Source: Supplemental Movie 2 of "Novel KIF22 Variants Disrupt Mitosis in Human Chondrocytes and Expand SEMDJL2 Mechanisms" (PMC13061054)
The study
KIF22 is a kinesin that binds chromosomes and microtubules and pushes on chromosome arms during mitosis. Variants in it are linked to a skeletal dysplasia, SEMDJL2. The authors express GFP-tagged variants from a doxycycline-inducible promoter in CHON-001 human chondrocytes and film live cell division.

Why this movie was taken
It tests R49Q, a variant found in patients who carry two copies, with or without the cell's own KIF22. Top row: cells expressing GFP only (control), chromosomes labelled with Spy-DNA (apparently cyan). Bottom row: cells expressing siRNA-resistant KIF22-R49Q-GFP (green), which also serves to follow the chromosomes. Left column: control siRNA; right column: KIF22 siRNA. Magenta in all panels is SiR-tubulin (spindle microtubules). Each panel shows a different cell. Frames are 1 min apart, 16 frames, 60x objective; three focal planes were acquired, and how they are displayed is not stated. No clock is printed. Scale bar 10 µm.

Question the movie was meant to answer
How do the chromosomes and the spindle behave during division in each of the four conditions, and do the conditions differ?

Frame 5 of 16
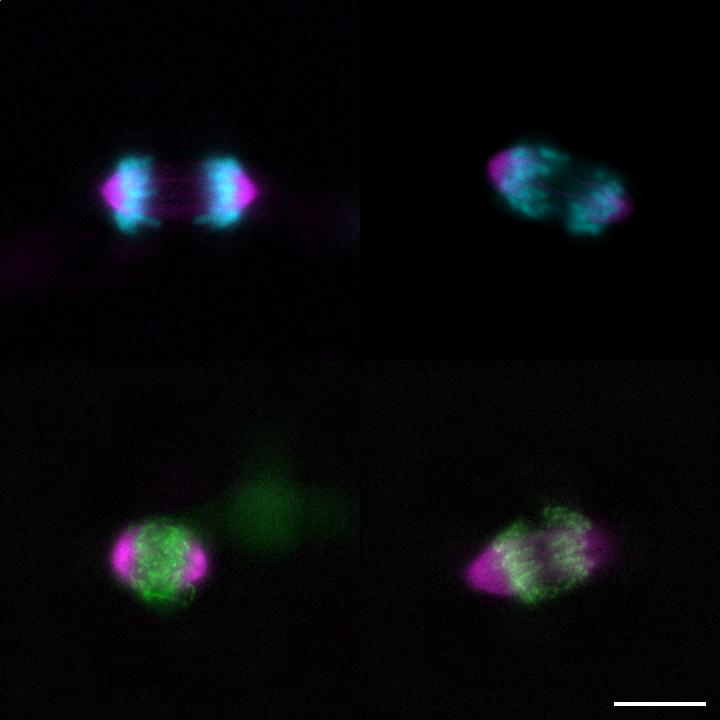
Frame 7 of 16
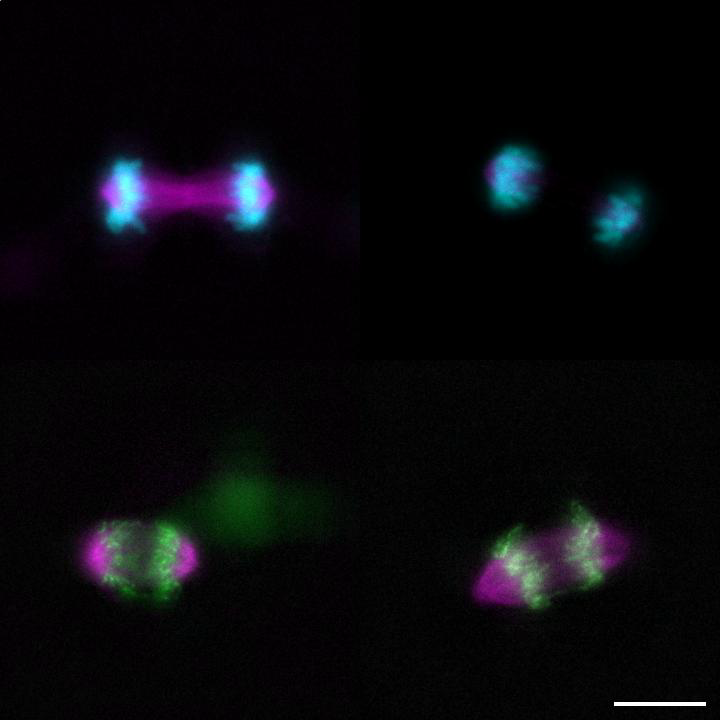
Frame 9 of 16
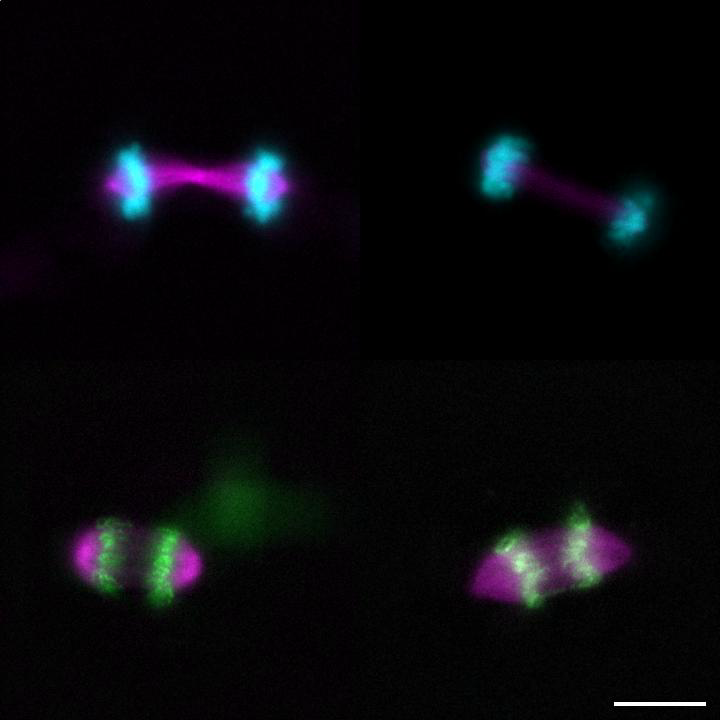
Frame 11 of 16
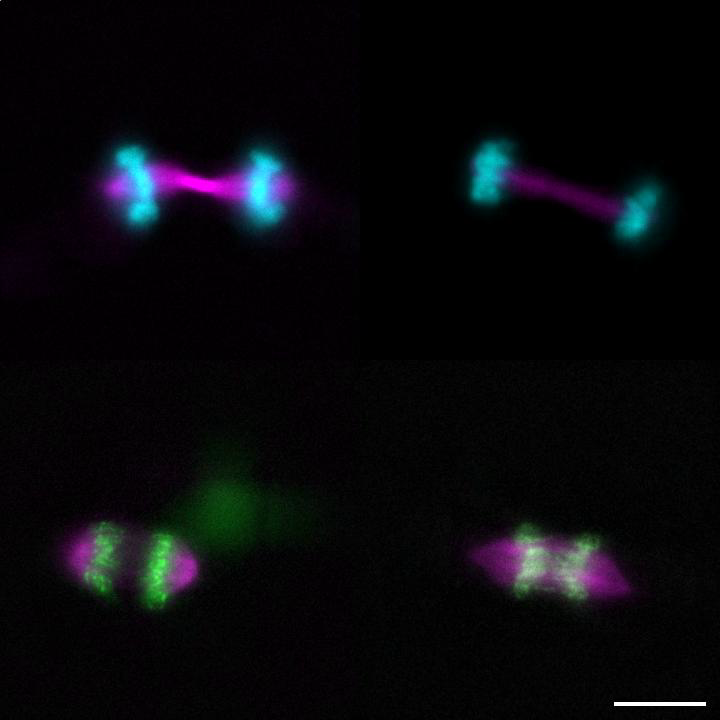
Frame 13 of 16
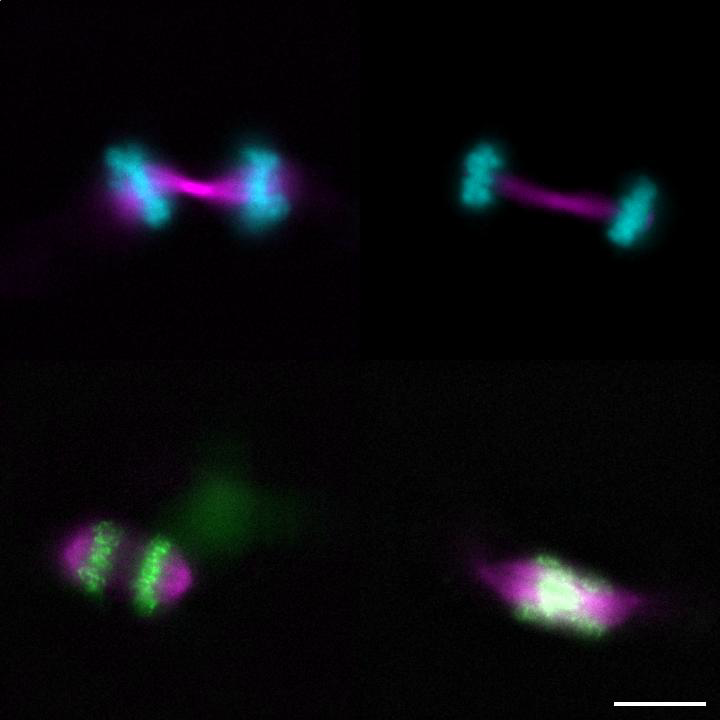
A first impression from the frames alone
Separated R49Q chromosomes return to the equator while the poles stay apart, apparently at increasing speed. Seen: the sets reach about 7.5 µm apart (frame 7), then about 6.6 (9), 5.3 (11) and 4.2 (12), and no gap is resolved by frame 13, with the poles still about 17-18 µm apart. Closure goes from roughly 0.5 to 1 µm/min. Established: arm-pushing KIF22 should be turned down in anaphase, and dominant variants cause recongression. Inference: R49Q keeps pushing, and the late speed-up suggests that poleward resistance fades during mitotic exit rather than that the push is constant against constant pull. Since the half-spindles lengthen, kinetochore fibres must either regrow or lose their chromosomes. One cell; the late points are few and could be distorted by tilt.

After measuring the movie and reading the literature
Mutant-motor chromosomes part, then drift back together
In one dividing human cartilage cell carrying the R49Q form of the motor KIF22, the two chromosome sets separate and then slide back toward each other while the spindle ends stay apart, a reversal the source paper already plots; a steady speeding-up does not hold.

KIF22 pushes chromosome arms away from spindle poles and is normally turned down at anaphase so that sister sets can part. The first reader saw, in one R49Q-GFP cell depleted of its own KIF22, the sets come back together at apparently increasing speed.

The tests that would settle the cause, a motor-dead R49Q and kinetochore tracking, cannot be run on this movie. What follows is what is seen.

The return is real in this one cell. Chromosome sets are 7.3 µm apart at frame 7 and 4.3-4.6 µm at frame 12 by two methods, with processing error of 0.02-0.22 µm. Spindle length changes only from 17.8 to 17.2 µm and both half-spindles lengthen, though the spindle edge at frame 12 depends on threshold. Tilt of the whole spindle is not enough.

A sustained speed-up is not there. Closure goes 0.30, 0.53, 0.98, 0.81, 0.49 µm/min: a slow turnaround, a fastest minute, then slowing, in all 45 analysis settings. The reader was right that later minutes are faster on average (0.76 against 0.42 µm/min), but this does not show that poleward resistance is fading. The fastest steps coincide with the spindle swinging in the image plane. Frames 13-14 are blurred and partly saturated; the mass lengthens again by frames 15-16.

Reversal also occurs in three of three dominant-variant cells, by 18-29%, and in neither of two wild-type cells. R49Q with control siRNA dips 17% and recovers; GFP-only controls dip 5-7%, so only the larger returns are informative. The best explanation is arm-pushing by a motor not fully switched off, the authors' own model, although R49Q pushes less in monopolar spindles. The X-shaped chromatin matches the 2022 eLife account of central chromosomes being pushed most. That study found centromere-to-pole distance unchanged, so a chromatin label does not show that kinetochore fibres regrow or detach.

The paper already contains the finding: Fig. 4A appears to show this cell rejoined at 10 min, and Fig. 4B plots the mean fall in 23 cells, about 8.5 to 3.7 µm by eye. The prose gives only maxima.

What is left is small: a return with little pole approach, in one cell, unlike HeLa mutants.

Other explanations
Arms move while k-fibres stay short (about 60%, within the main explanation): in HeLa the mutants moved arms more than centromeres and centromere-pole distance was unchanged. So 'k-fibres must regrow or detach' is not forced. Against: here the whole visible mass moves. Untested: no centromere label.
Poleward resistance fading at mitotic exit (about 15%): later minutes are on average faster than the first two, but there is no sustained acceleration; untested.
Over-expression (under 20% as sole cause): the R49Q line has the highest mean KIF22 level, about 2.5-fold (by eye); but the WT line at about 2-fold separates normally (14.8 µm maximum).
Chromatin thread at the lower edge, frames 7-10, pulling the sets together (about 10%): one thin thread at an edge, whereas the centre approaches most.
Furrow or shape compression (about 25% as a late contributor, under 10% for frames 7-11): tubulin width between the sets stays 6.0-7.0 µm.
Whole-spindle tilt alone (under 5%): ratio test; weaker at frame 12, where spindle length depends on threshold.

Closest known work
PMC13061054 (source, opened): same condition; the reversal is plotted in Fig. 4B and the cell shown in 4A; speed and half-spindle lengthening are not discussed.
PMC9302971 (Thompson 2022 eLife, opened, text only): nearest earlier paper. Dominant KIF22 mutants and T463D in HeLa/RPE-1; distance rises, falls, rises again; central chromosomes pushed more than peripheral; centromere-pole distance unchanged. Differs: other variants and cell types, and there the poles approached during recongression.
Left as new: only the near-constant spindle length during the return, in 1 cell.
Soeda 2016 and Wolf 2006 known only as cited in opened papers. PMC11233920 seen in search, not opened.

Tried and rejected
Sustained acceleration: quadratic fits and 45 analysis settings; rejected, although later minutes are faster on average. Whole-spindle tilt: insufficient. Frame duplication: none. Furrow pinch before the return: none seen to frame 12. First axis fit failed in R49Q control-siRNA frames 8-10 because the crop caught a neighbouring cell; redone. The first four WT values in a check (before clear separation, 3.6-4.5 µm) are unreliable because that plate is oblique. Frames 13-16 not used. Not possible here: motor-dead R49Q, kinetochore tracking, photoactivation.

